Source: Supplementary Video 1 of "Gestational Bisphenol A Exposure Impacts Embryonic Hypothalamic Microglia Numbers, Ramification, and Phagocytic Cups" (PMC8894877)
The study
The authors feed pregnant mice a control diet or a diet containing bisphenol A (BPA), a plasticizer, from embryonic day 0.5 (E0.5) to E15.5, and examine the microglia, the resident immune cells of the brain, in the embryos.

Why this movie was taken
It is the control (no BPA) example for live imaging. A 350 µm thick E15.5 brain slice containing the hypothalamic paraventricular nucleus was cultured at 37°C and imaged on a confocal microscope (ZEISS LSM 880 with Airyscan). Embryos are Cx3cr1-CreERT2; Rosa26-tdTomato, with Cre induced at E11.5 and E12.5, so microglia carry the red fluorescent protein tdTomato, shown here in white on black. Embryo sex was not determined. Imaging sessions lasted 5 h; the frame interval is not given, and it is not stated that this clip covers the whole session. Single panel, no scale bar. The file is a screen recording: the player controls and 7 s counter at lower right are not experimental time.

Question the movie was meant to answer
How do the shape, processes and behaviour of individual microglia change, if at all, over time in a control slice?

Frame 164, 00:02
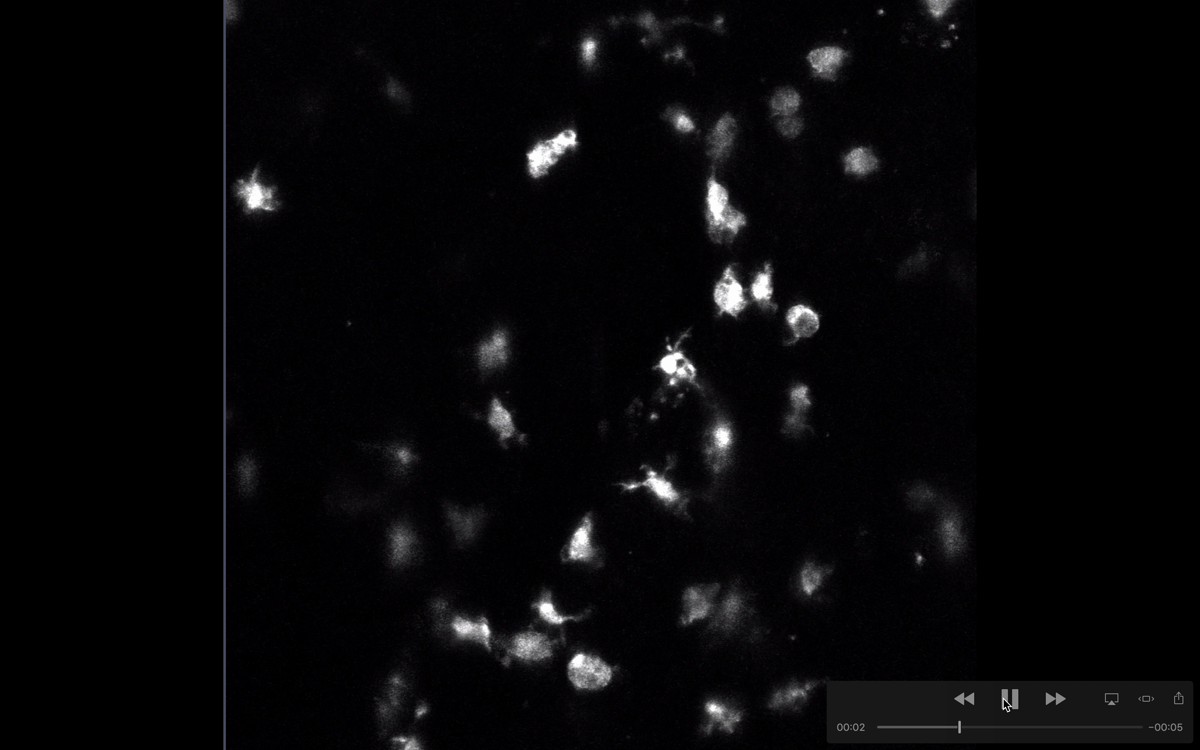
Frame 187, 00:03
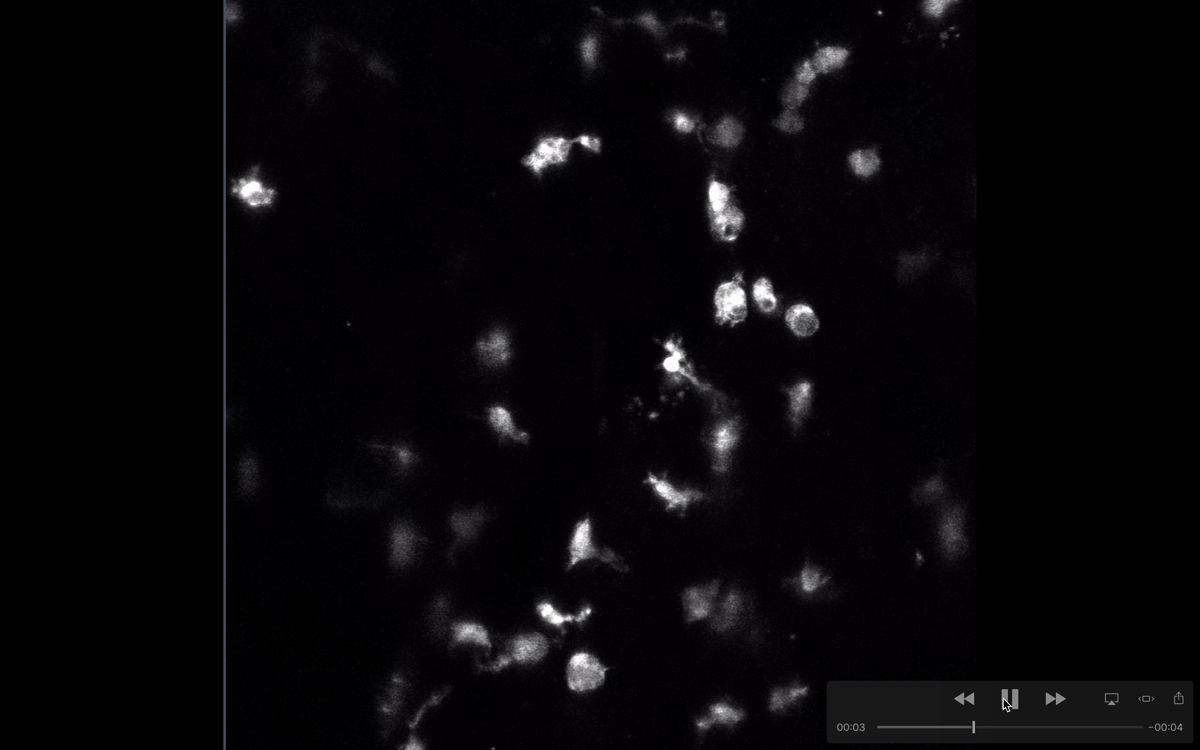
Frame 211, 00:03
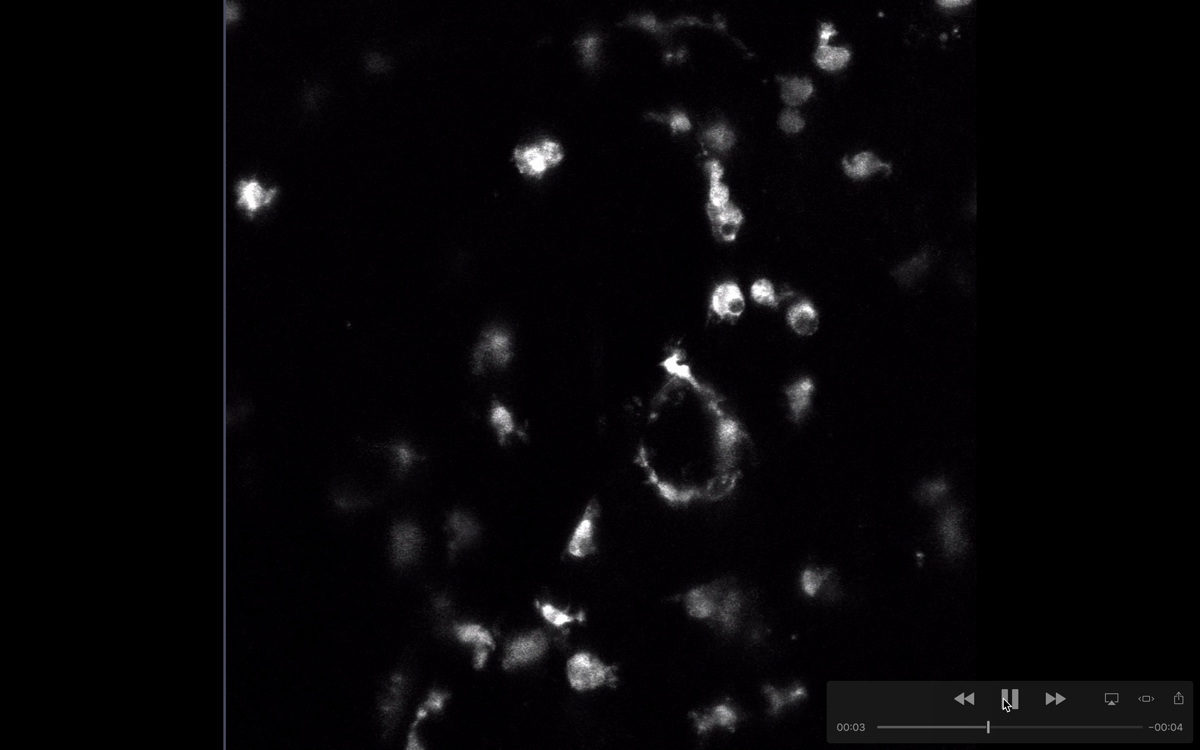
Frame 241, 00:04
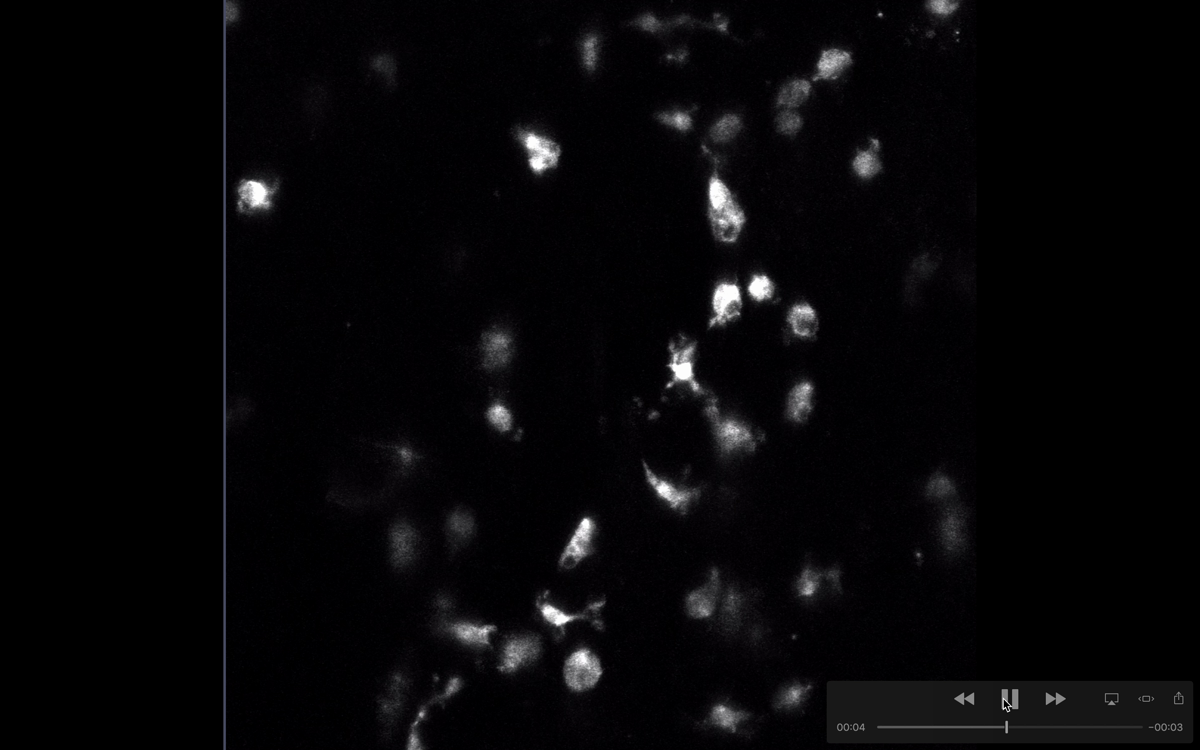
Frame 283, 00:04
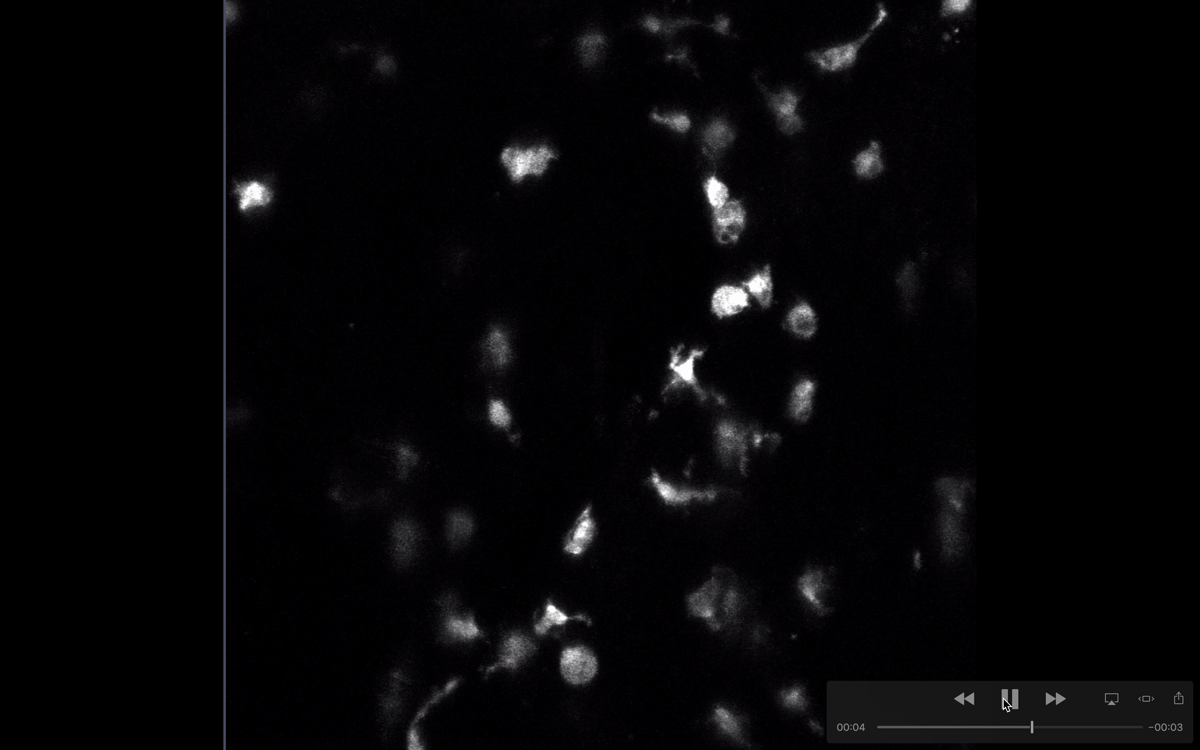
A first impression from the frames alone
Three microglia outline one shared curved boundary, then leave it one arm at a time. Seen: from about frame 158 a strand links the central cell to the blurred neighbour. At about frame 211 the third cell's arms and a thin strand through the fragments nearly close a ring several cell bodies wide. The ring opens by about 236-249. The third cell's crescent still follows the same curve near 283-288. The dark space does not visibly shrink. Inference: the cells may be spreading along an existing surface such as a vessel wall, a cluster of unlabelled cells or an extracellular boundary, and sharing it briefly. Closure within about one image suggests either very fast extension or processes entering the plane together. The background does not predict multicellular outlining of one structure.

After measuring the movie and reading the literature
Three microglia briefly ring an unlabelled space
In one control embryonic mouse hypothalamus slice, arms of three neighbouring microglia line up once, for about three images, as a nearly closed oval of roughly 40 by 60 µm around a dark space, then withdraw; with only microglia labelled, one cannot tell whether they followed a real hidden structure or lined up by chance.

Microglia in embryonic brain constantly extend and withdraw arms, and can wrap dying cells or lie along vessels. The first reader saw three of them outline one oval space in a control hypothalamus slice and proposed a shared hidden surface. That surface cannot be tested here: only microglia are labelled and there is no z-stack. What follows rests on 1 event, in 3 of 70 images, in 1 of 2 movies.

The ring is there. In images 29-31 (frames 211-228), arms from an upper cell, a blurred neighbour and a lower cell form a nearly closed oval. The occupied share of the contour rises from 0.5-0.6 to 0.87 in image 30 and is 0.62 two images later. By the scale bar on the same field in Fig 3A, the inside measures about 42 by 60 µm. Its ellipse-fit score, 0.85, exceeds 0.65 elsewhere in this movie and 0.70 in the BPA movie.

The sudden closure mostly dissolves. The right side forms about five images earlier, the bottom-right in image 28, the left arm in 29, and the upper-left gap fills most in 30. One tip advances about 12 µm, then shortens gradually. No whole-field jump occurs. Ordinary process movement suffices, though the frame interval is not given.

For a real object: the curve is smooth, the right arc is occupied again later, and shifting quadrants independently in time never matched the ring anywhere in the field (0 of 60). That test cuts cells that span quadrants and so flatters the ring; Video 2's best chance arrangement also came out at 3 of 60.

Against it: comparable gaps stay about as empty, so the dark space says little. It is also crossed. The neighbour bulges into it in image 20, and from image 51 the lower cell extends into it until 22% of the core is filled. The neighbour's blur suggests another depth. By coverage alone, chance arrangements came close: 0.82 here and 0.85 in Video 2, against 0.90.

I give about 50% to an unlabelled object, 40% to coincidence among cells already bordering a gap and 10% to depth effects. The cause is untested.

The paper neither describes nor plots the ring; it counts ramification and small single-cell cups. A review I opened describes embryonic microglia contacting vessels and radial glia. What remains new is a single three-cell ring; my searches covered open papers only. A modest lead.

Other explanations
1. Coincidental alignment of three cells that already border the same gap: about 40%. For: one event, three images; the space is crossed before and after; similar gaps stay just as empty; coverage-only scores were close to chance arrangements. Against: smooth fit and near-simultaneous extension.
2. Processes drifting into the plane, or arcs at different depths merging in the image: about 10%. A whole-field focal jump is excluded; a local depth change is not. For: the blurred neighbour. Against: ordered extension and gradual withdrawal of one tip.
3. Exceptionally fast extension: not needed. 12 µm in the fastest step is about 3-6 µm/min if images are 4.3 min (5 h over 70 images) or 2 min apart (Fig 4G stills); both intervals are assumptions.
4. Shared engulfment of one large target: a minor variant of the 50% object reading (about 5%). Against: size, no narrowing, no internalised load seen.
5. Impermeable vessel lumen: disfavoured variant, because labelled processes appear inside the oval unless they pass above or below it.

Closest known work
Nearest opened: PMC10213237 (review of embryonic microglia, passages read): embryonic microglia contact vessels and radial glia; it cites hindbrain microglia contacting several separate endothelial tip cells at once (Fantin 2010, PMC2938310, not openable). Same: embryonic microglia shaped by a structure. Differs: structure labelled; no transient ring by several cells in the passages read. What is left as new: one unlabelled, three-cell, three-image ring.
PMC8894877 (source, opened): same movie; dynamic control microglia and small single-cell cups.
PMC5998590 (embryonic hypothalamic microglia after electroporation, passages read): same region and age; no ring found.
PMC8525634 (microglia fortify the glia limitans after head injury; abstract, plus a passage with no match for honeycomb or encircling): several microglia on one surface, but adult and injured.
PMC9674339 (zebrafish engulfment; abstract, search inside gave no match): one cell engulfs one neuron at a time.
PMC11335649 (microglia and vessels, rat cortex): abstract opening only.

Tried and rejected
Whole-field focal jump, drift or splice: rejected. Persistence of the dark space as evidence of an object: rejected, comparable gaps are about as empty. Ring search by coverage alone: too permissive (0.90 here; 0.82 and 0.85 for chance arrangements in Videos 1 and 2), so an ellipse-fit score was added. Circular shift on the ring contour alone (p=0.009): contour picked after seeing the ring, so replaced by a field-wide version (0 of 60 in Video 1; 3 of 60 for Video 2's best arrangement). A faint second ring-like pair of blurred cells at left: a persistent gap with no closing event, not pursued.

